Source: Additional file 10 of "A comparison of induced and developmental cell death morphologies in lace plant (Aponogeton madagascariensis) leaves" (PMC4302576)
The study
Holes form in lace plant leaves by programmed cell death during development. The authors apply heat, salt, acid or base at several strengths to leaf cells that would not normally die in this process, film them live, and compare what they see with developmental cell death.

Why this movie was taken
It is the milder of two base treatments (30 mM NaOH; the other is 1 M). A piece of window-stage leaf, about 5 mm2, was mounted in the solution under a sealed cover slip. Single view of epidermal cells near the veins, the type that does not die during hole formation, by colour DIC light microscopy without fluorescent markers. In untreated leaf, pink is anthocyanin in the vacuoles of the underlying mesophyll cells; chloroplasts carry chlorophyll. Playback is about 45 times real time; no clock or scale bar is visible in the frames supplied.

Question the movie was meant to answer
How do the colour and visible structure of these cells, including vacuole, vesicles, nucleus, chloroplasts and plasma membrane, behave over time in 30 mM NaOH, and how does this compare with developmental cell death?

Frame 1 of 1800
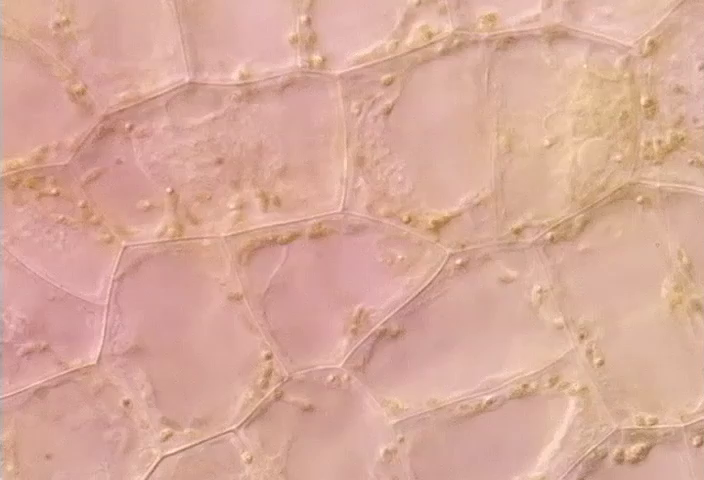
These are epidermal cells near a leaf vein, joined along shared walls over mesophyll. Each mature cell is mostly central vacuole, whose turgor presses a thin layer of cytoplasm against the wall. That layer carries the chloroplasts and nucleus, and strands of cytoplasm can cross the vacuole; in living plant cells, actin and myosin keep this cytoplasm streaming. Proton pumps on the tonoplast keep the vacuole acidic, and anthocyanin in the mesophyll vacuoles below changes colour with pH, so it serves as a built-in indicator.

NaOH at 30 mM is strongly alkaline. The experiment asks whether hydroxide overwhelms pH control and damages membranes, and whether these cells, normally spared during hole formation, then die in the orderly way of developmental death or simply fail.

At this point the cells still look largely intact. Chloroplasts line the walls, fine strands cross some cells, vacuoles look clear, and no plasma membrane has plainly pulled away from its wall. A rounded body in the chloroplast-rich cytoplasm of one cell is possibly its nucleus. Anthocyanin persists but is uneven, weaker toward that cell; this could be natural variation or early alkalinisation, since the exposure time before filming is unknown. One frame cannot show whether streaming continues.

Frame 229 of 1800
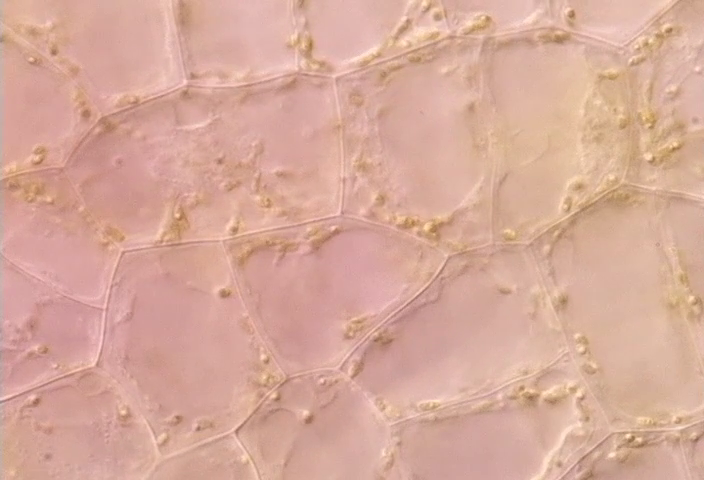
The cytoplasm is still being rearranged, so these cells have probably kept enough ATP and working actomyosin to move it despite the NaOH. Chloroplasts change places along the walls by different amounts in neighbouring cells, which fits streaming better than drift of the tissue. The fine strand crossing the central anthocyanin-backed vacuole disappears, while thin curved strands or membranes form and shift in the pale cell.

In that pale cell, the chloroplast-rich cytoplasm gradually narrows toward the side wall and the vacuole clears beside it. The rounded body, possibly the nucleus, loses its outline; it may have moved or left the focal plane, so this is not evidence of nuclear breakdown.

Anthocyanin persists in much the same uneven pattern, with no sweeping colour shift, so most mesophyll vacuoles are probably still holding their pH. No tonoplast has visibly collapsed and no plasma membrane has clearly retracted. Hydroxide may be entering slowly or still being buffered; these changes alone do not show that death has begun.

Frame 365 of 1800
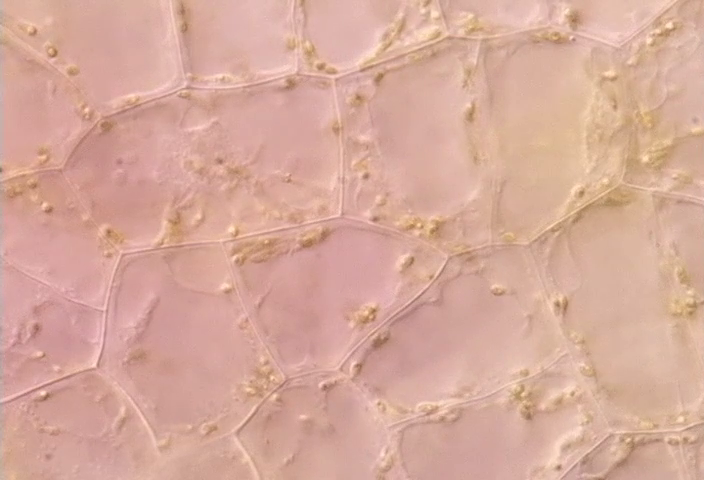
Cytoplasm is still shifting, but mostly by local rearrangement: in the central anthocyanin-backed cell a chloroplast clump edges inward from the wall while another chloroplast arrives nearby, yet other clusters stay close to where they were. Some actomyosin transport probably continues, though I would soften the earlier inference: slow movement could also come from strands losing tension or membranes slackening.

In the cell to its lower left, a fine strand ending at a chloroplast sharpens into a lasting arc that cuts off a corner. It is probably a transvacuolar strand or tonoplast fold. Along the opposite side, a ragged band of cytoplasm comes to lie farther from the wall. This may be early retraction of the protoplast or a cytoplasmic sheet sliding over the vacuole; no continuous gap along the wall settles it.

Curved membranes in the pale cell and in the small cell below fade, so they were transient or left focus. Anthocyanin keeps its uneven pattern, giving no sign of widespread vacuolar alkalinisation, and no cell has clearly collapsed.

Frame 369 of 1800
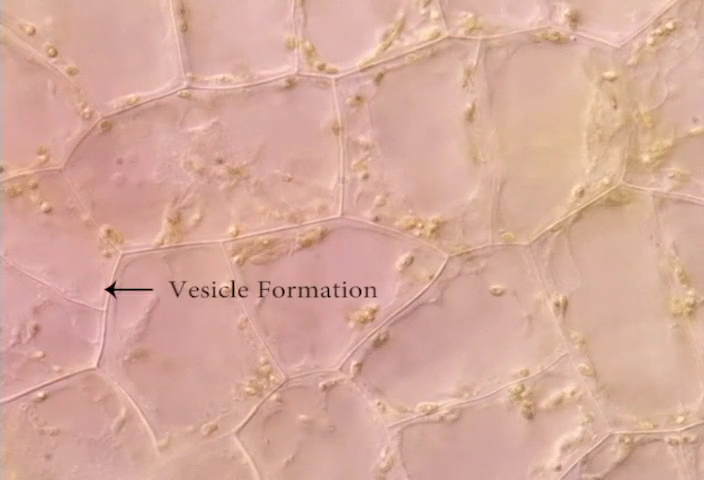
The cells have not visibly changed over these few frames: chloroplasts, cytoplasmic bands and the uneven anthocyanin all stay in place, so there is no sudden loss of vacuolar content or collapse of the protoplast.

What is new is the authors' label, which marks vesicle formation at the wall between the lower-left cell and its smaller neighbour, close to the ragged cytoplasmic band described earlier. I cannot resolve a distinct vesicle there yet, so the identification is theirs. If vesicles are forming, stressed membrane may be rounding up into closed compartments, either from tonoplast or plasma membrane that has lost its attachment to wall or cytoskeleton, or from swollen endomembranes as ion and pH balance fails. Active membrane trafficking or autophagy could also produce them, and DIC without a membrane marker cannot separate these. The lettering covers the arc with its chloroplast, so its fate is unknown here.

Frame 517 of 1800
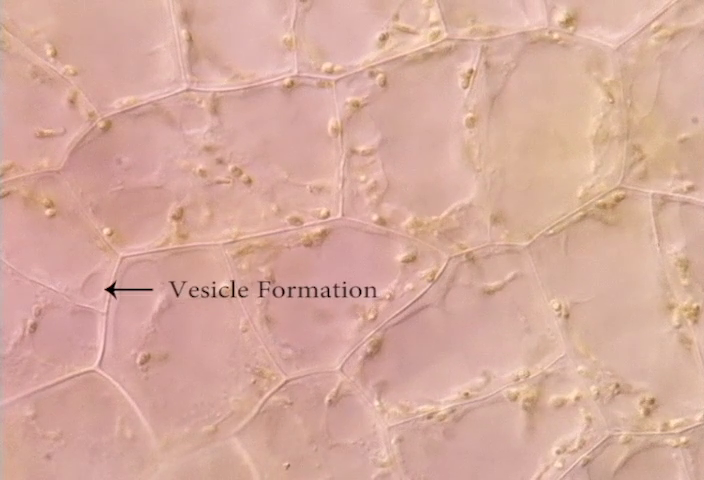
Membranes inside these cells are now visibly remodelling. At the authors' label, a faint rounded outline appears in the smaller cell beyond the wall, apparently the vesicle they mark; it is therefore separate from the ragged cytoplasmic band in the lower-left cell. It could be tonoplast bulging into the vacuole or a swollen endomembrane compartment, and its contents are unknown.

Below the pale cell, a smooth membrane loop that bulged into the vacuole opens into an arc, then shortens to a thin strand ending at a pair of chloroplasts beside the wall. This fits a tonoplast fold or cytoplasmic sheet being drawn back, though part may have left focus.

Chloroplasts in the central anthocyanin-backed cell disperse from their inner clump, and other groups travel along walls while that pair barely moves. Such selective movement makes continuing actomyosin transport more likely. Anthocyanin remains and no protoplast has collapsed, so the cells appear stressed but probably still alive.

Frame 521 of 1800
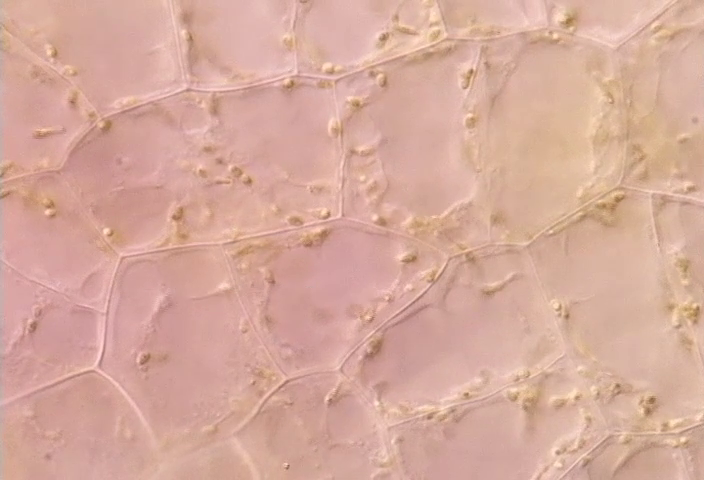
The cells hold essentially the same state over this very short interval: chloroplasts, cytoplasmic bands and the uneven anthocyanin stay in place, with no sudden vacuolar leak or protoplast collapse. The rounded outline marked earlier persists in the smaller cell, so it outlasts the label, but it shows no resolvable growth.

With the lettering gone, the lower-left cell shows what became of its arc. A tapering strand now runs from a thickened, granular base near the side wall and fades out within the vacuole, no longer visibly cutting off the corner. The strand has probably lost an anchor and is being drawn back, or its far end has left focus; the change itself was hidden.

In the same cell, a smooth contour lies just inside the wall and rounds off the upper corner. It was already there in the previous frame, and may be the tonoplast or a slightly retracted plasma membrane. Early plasmolysis therefore remains possible but unproven.

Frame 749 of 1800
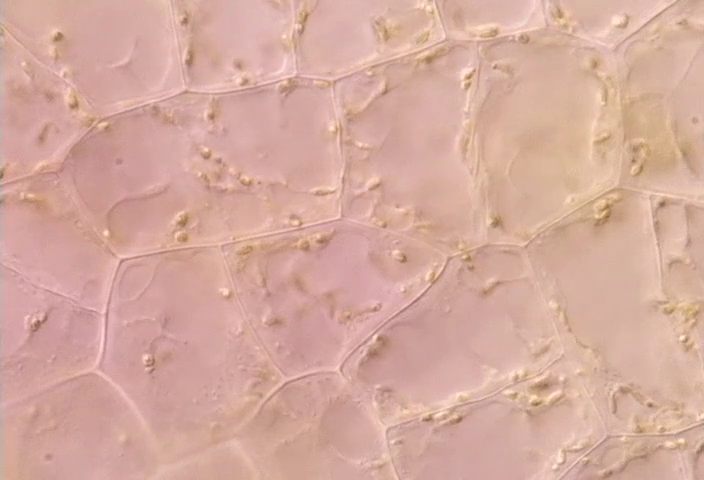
The cells are still redistributing cytoplasm, most clearly along the side wall of the large cell below the pale one. There, a strand that crossed into the vacuole swings toward the wall, then fades as its chloroplasts spread along the wall. At that cell's lower corner a clump disperses while an arched strand forms. Such uneven movement favours some surviving actomyosin transport, though slackening strands could contribute.

Membrane is also being closed off. In the lower-left cell the smooth contour that ran along much of the side wall narrows, closes into an oval at the upper corner by about frame 640, and then shrinks. Meanwhile the ragged cytoplasmic band beside it breaks into short, branched strands. A closed outline makes early plasmolysis less likely here; a tonoplast fold or a vesicle bulging into the vacuole fits better. The labelled outline across the wall persists, though fainter, and new arcs appear in the pale cell and in a large cell of the row above.

Blurred dark bodies gradually accumulate across the central cell, probably chloroplasts or cytoplasm above or below focus, although clumping anthocyanin cannot be excluded. Anthocyanin looks slightly duller but persists, so wholesale vacuolar failure is not evident.

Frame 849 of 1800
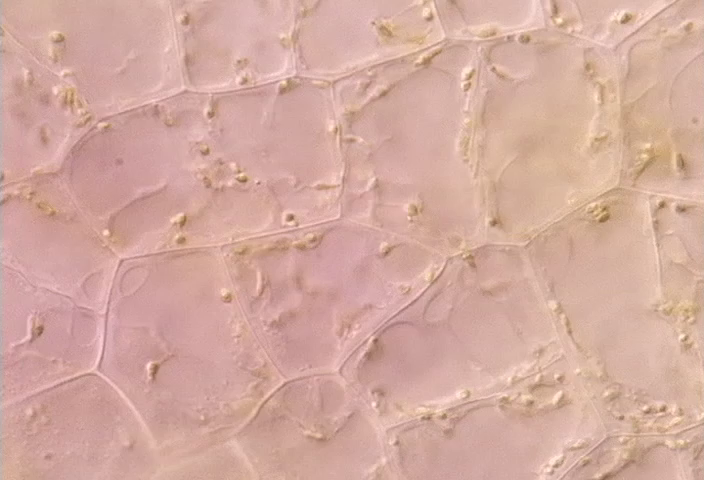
The cells mostly keep the compartments they already had. In the lower-left cell the closed oval at the corner persists, fading and then returning sharply, and the labelled outline across the wall fades and returns with it. Both sharpen together with structures throughout the field in one step at the very end, so refocusing, not new membrane, accounts for their reappearance. Their survival suggests real tonoplast folds or vesicles with some depth.

In the large central-lower cell, fine curved strands cross the vacuole more clearly than before, forming a network that meets a V-shaped fold at its upper wall. These are probably transvacuolar strands or thin cytoplasmic sheets. The fold looks like an oval only after the final step, so it may be the same structure seen at another level.

Transport probably continues: chloroplasts regroup in the upper-left cell, and more collect along the top wall of the narrow cell, while neighbouring clusters barely move. In the central cell, the blurred bodies show crisp, chloroplast-like edges before blurring again, so clumped anthocyanin is less likely. Anthocyanin persists and no protoplast has collapsed, suggesting stress-induced membrane remodelling rather than completed death.

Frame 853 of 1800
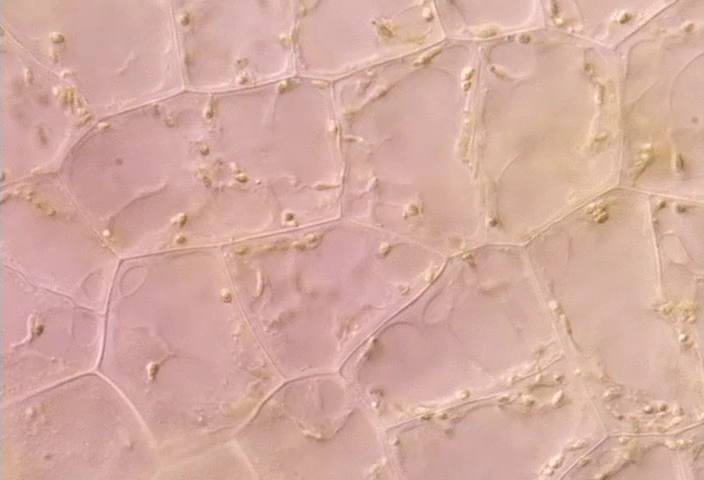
The cells hold the same state over this very short interval. The paired ovals on either side of the wall at the lower-left cell's corner, and the oval beside its broader curve in the large central-lower cell, all keep their size and place. The last of these looks slightly crisper, but no more than a small focus change could explain. That the outlines persist suggests real folds or compartments at this depth, though so brief a span cannot rule out slow swelling or tell tonoplast from endomembrane.

Chloroplast clusters stay at their walls, with at most slight shifts within groups such as the one above the central cell's upper wall. This neither supports nor weakens the case for continuing transport, because slow streaming would barely register here. Anthocyanin keeps its uneven pattern, and no vacuole or protoplast visibly gives way, so there is still no sign of abrupt tonoplast rupture.

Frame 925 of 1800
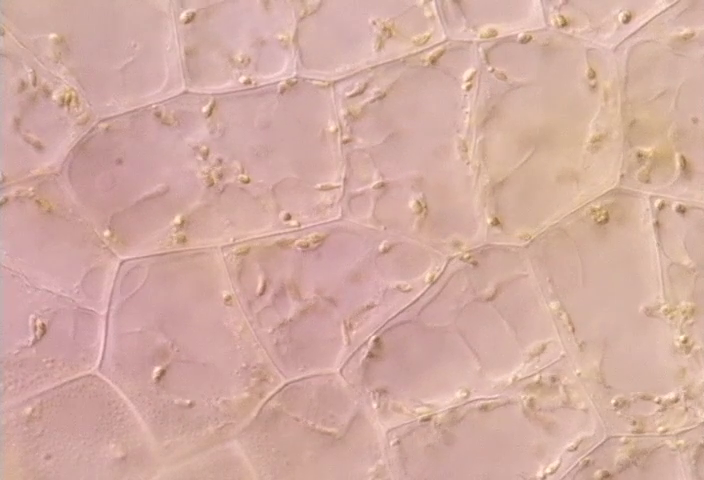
The vacuolar membranes keep much the same architecture, and no vacuole visibly collapses. In the large central-lower cell the oval loses its closed outline early, while a V-shaped fold and fine strands crossing the vacuole become distinct in the same positions they held before the last refocusing. The oval and the fold are therefore probably one structure seen at different depths, a tonoplast fold or cytoplasmic sheet rather than a sealed vesicle, and the strands probably lasted throughout. In the next cell, below the pale one, a short loop at the upper wall lengthens into an arc reaching into the vacuole, though focus may contribute there too. The paired corner ovals in and beside the lower-left cell persist, so they are better candidates for vesicles.

Chloroplasts thin out along the pale cell's far wall, and a loop forms around a group in the cell beyond. Some transport therefore probably survives. Sharper focus may explain the coarser granularity at the lower left. Anthocyanin still shows no sweeping shift, and the protoplasts remain extended.

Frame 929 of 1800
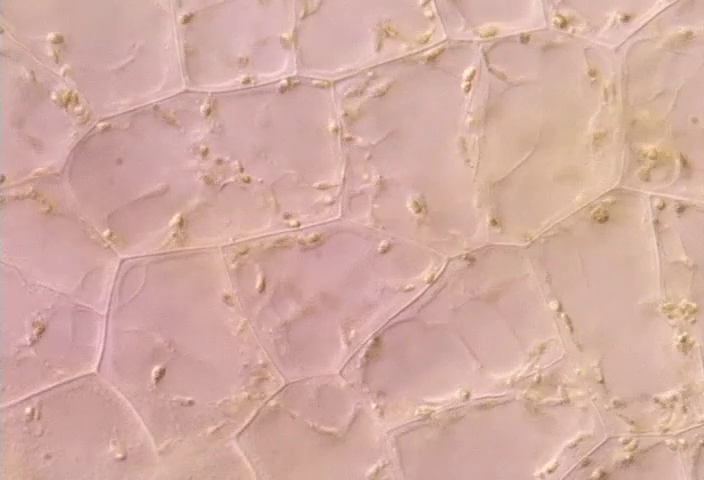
The cells probably have not changed state over these few frames. Chloroplasts, strands and walls sharpen or fade together in many cells, which fits a focus change better than simultaneous reorganisation. At the lower left, the coarse granularity gives way to well-defined chloroplasts and walls, so it was probably material at another depth rather than cytoplasm breaking into granules.

The strands crossing the large central-lower cell fade, as does the long arc in the next cell. They need not have been withdrawn, and some of the lengthening I described earlier may have been focus too. Along that next cell's lower wall, the chloroplast-rich loop loses its clear outline while a cytoplasmic edge near the side wall sharpens. Streaming could contribute, but this interval cannot show it.

The paired corner ovals persist through the shift, so they are probably real compartments or folds with some depth. Anthocyanin stays uneven and the protoplasts remain extended, with no sign of vacuolar rupture.

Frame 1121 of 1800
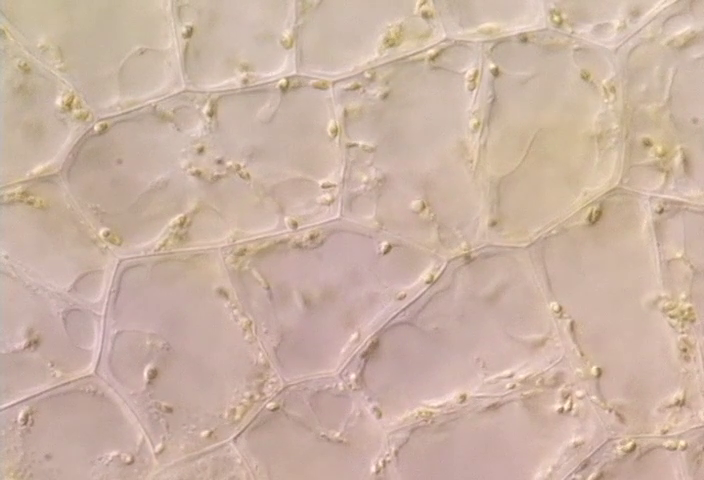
The mesophyll vacuoles are now probably losing pH control: anthocyanin's pink gives way to a grey-green tone, first beneath the upper-left cells, then across the upper rows and toward the lower cells. The centre keeps colour longest but turns mauve. This gradual, uneven advance fits alkali penetrating the tissue better than a uniform camera colour change. In other plants, anthocyanin passes from pink through mauve or blue toward yellow-green as pH rises. Hydroxide entry may be outrunning the proton pumps, although pigment leakage or degradation could contribute.

Membrane remodelling continues above. In the upper-left epidermal cell, an open arc beside the wall becomes a rounded, nearly closed profile, while two distinct profiles now line the wall inside the lower-left cell's neighbour. These are probably tonoplast folds or vesicles.

Chloroplasts below the pale cell rearrange at a corner, but many clusters barely move late on, so transport may be weakening. The protoplasts remain extended, so colour loss here precedes any visible collapse.

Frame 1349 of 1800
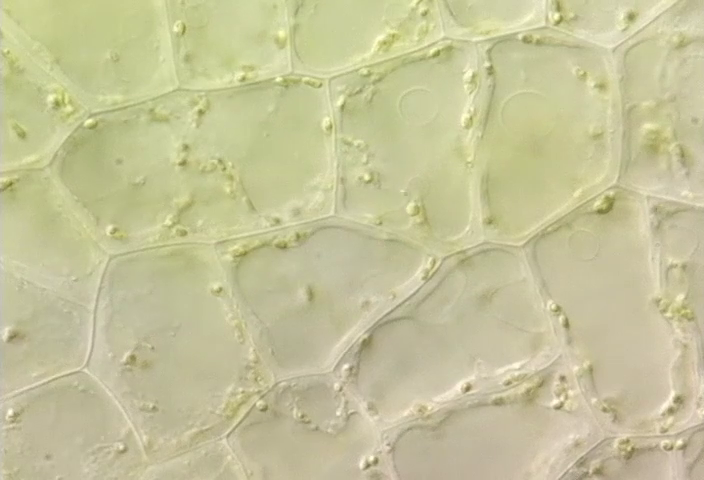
Alkali has probably now overwhelmed pH control in most mesophyll vacuoles in view. Anthocyanin's remaining pink fades to grey, then turns yellow-green, strongest beneath the upper-left cells and weakest toward the lower right. The loss is gradual rather than a single step, and the last cells to lose their pink do so about 170 frames after the first. Such a travelling gradient favours penetrating hydroxide over a camera shift, though pigment degradation could add to it.

In the elongated upper-left cell, a curved strand with a thickened free end is complete at first, then thins from the wall outward until only a small granular body stands out, with a faint line behind it. It may be losing cytoplasm, but a refocusing late in the interval removes part of its contrast, so loss of its anchor is not shown. The paired corner ovals remain for roughly the first half and then fade in both cells, so they probably reopened or merged with the vacuole, though depth may contribute. Nearly circular profiles in the pale cell and its neighbour become distinct at the late refocusing; their age is unknown. A smaller one in the cell below the pale one was already visible well before it.

Many chloroplast clusters keep their places, so transport may be weak, but the protoplasts remain extended. Death is not yet demonstrated.

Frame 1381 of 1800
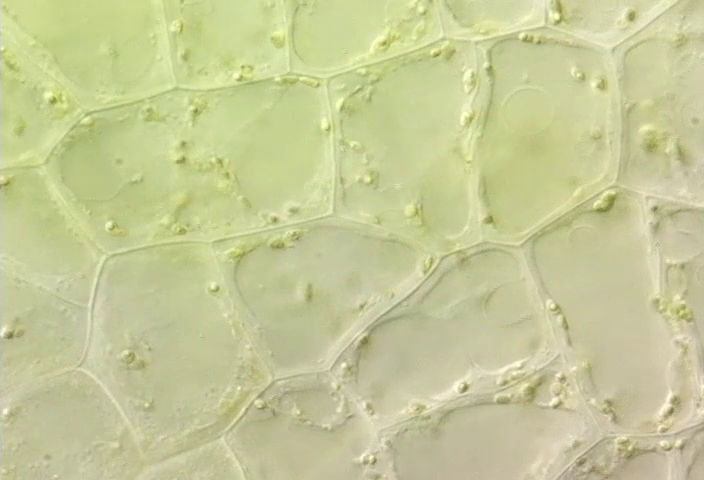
Alkali probably continues to spread through the mesophyll: anthocyanin's yellow-green deepens steadily beneath the upper-left epidermal cells and reaches further toward the lower left, while the lower-right tissue remains greyish. That direction still fits hydroxide advancing through the tissue, with pigment degradation as a possible contributor.

In the elongated upper-left cell, a thin curved line regains contrast between the small granular body and the side wall. It follows the course of the earlier strand, so that strand or tonoplast fold probably persisted at low contrast rather than breaking. Circular profiles behave differently next door: the one in the adjoining cell fades early, the larger one in the cell beyond persists, and the small one below that opens into a partial arc. Some may be vesicles or folds reopening, though depth matters too.

Most chloroplasts barely move, consistent with weak transport over this short span. No protoplast visibly collapses.

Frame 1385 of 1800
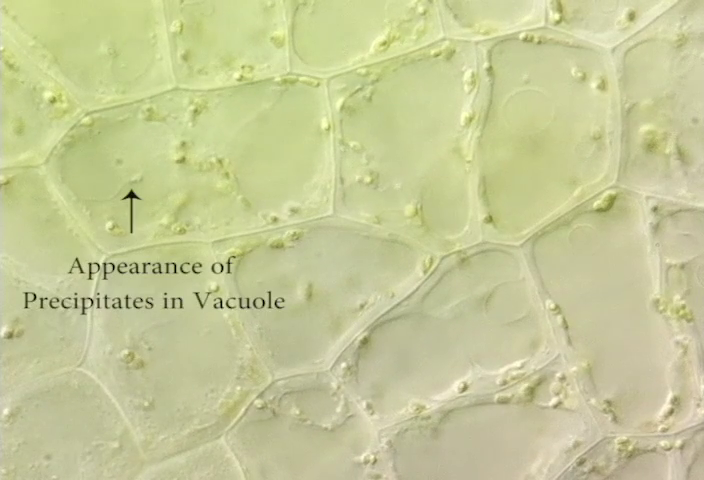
The epidermal and mesophyll cells show no visible change over these few frames: the yellow-green gradient, chloroplast clusters and circular profiles all hold, and no protoplast collapses. What is new is the authors' label, which identifies precipitates in the vacuole of the elongated upper-left cell and points to the small granular body at the free end of the curved strand.

Their reading is plausible because this cell lies where anthocyanin in the mesophyll below reports strong alkalinisation. If its own sap is also turning alkaline, dissolved material such as calcium or magnesium phosphates, proteins or phenolics could come out of solution. However, the body sits where the strand's thickened end was seen much earlier, and it still meets the thin contour reaching toward the side wall. It could therefore be cytoplasm clinging to a tonoplast fold, or precipitate caught on one. DIC cannot show its composition. Precipitation would indicate altered vacuolar chemistry, but it would not by itself show tonoplast rupture or death.

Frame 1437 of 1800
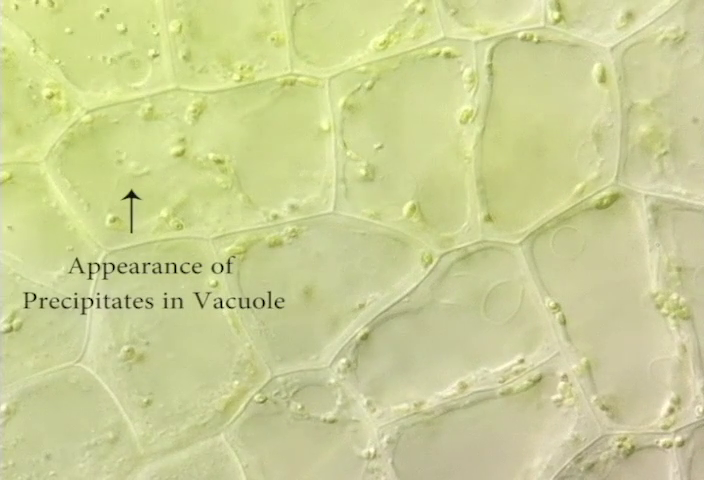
Alkali is probably still changing vacuolar chemistry. Anthocyanin's yellow-green deepens beneath the upper-left cells and spreads toward the lower left. In the labelled cell, small granules join the first near the arrow, supporting the authors' precipitation reading. The thin contour once touching that body fades while the granules remain, so I would now give less weight to a strand remnant.

In the cell above it, where the colour changed earliest, many refractile particles appear near the end, within about twenty frames, with a round profile beside them. The surrounding walls keep their sharpness, so precipitation in the sap is more likely than a focus change, though displaced organelles remain possible. The vacuole shows no visible rupture yet.

Membranes are probably still remodelling. The large circle two cells beyond the labelled cell fades late, while the partial arc below it closes into a ring and another outline in the large central-lower cell becomes a distinct oval. Folding, vesiculation or depth could explain this. A few chloroplasts regroup in the cell that loses its circle, but most clusters stay put, so transport looks weak. The protoplasts remain extended.

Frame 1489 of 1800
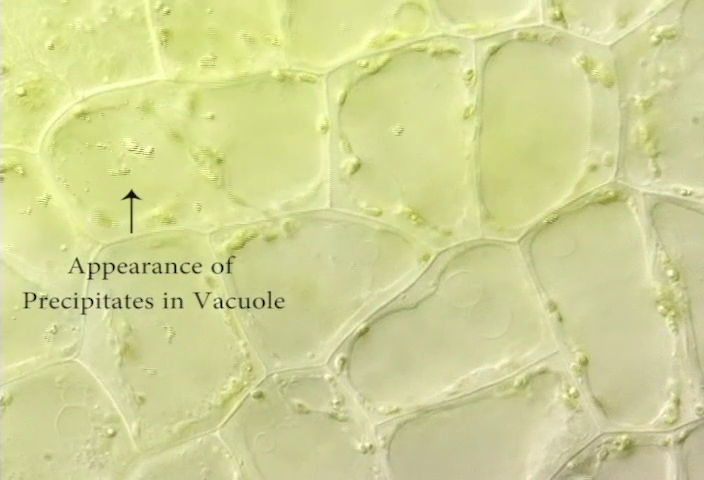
The first epidermal cell now fails. In the cell above the labelled one, particles gather into large clumps, then the vacuole's outline disappears within a few frames, leaving flat, granular contents, while the wall it shares with the labelled cell stands out sharply and its next neighbour fills with particles. Alkali has probably precipitated solutes in the sap and then broken the tonoplast, with sap mixing into the cytoplasm. This is where anthocyanin lost its pink first.

Solutes are probably also still coming out of solution in the labelled cell, where faint granules near the arrow become several larger refractile bodies in a loose cluster. A free speck in the cell beside it wanders across the lumen, so sap there is still fluid; Brownian movement of vacuolar aggregates is also reported late in developmental death in this plant (PMC3118178).

Two cells along the row from the labelled cell, a smooth boundary rounds off and leaves a pale gap on the far side. The large cell below that row gains a wavy inner edge along its upper wall. Chloroplasts lie in the gap, outside the smooth edge, so it is more probably tonoplast than retracting plasma membrane. Yellow-green spreads toward the lower right, consistent with advancing alkali.

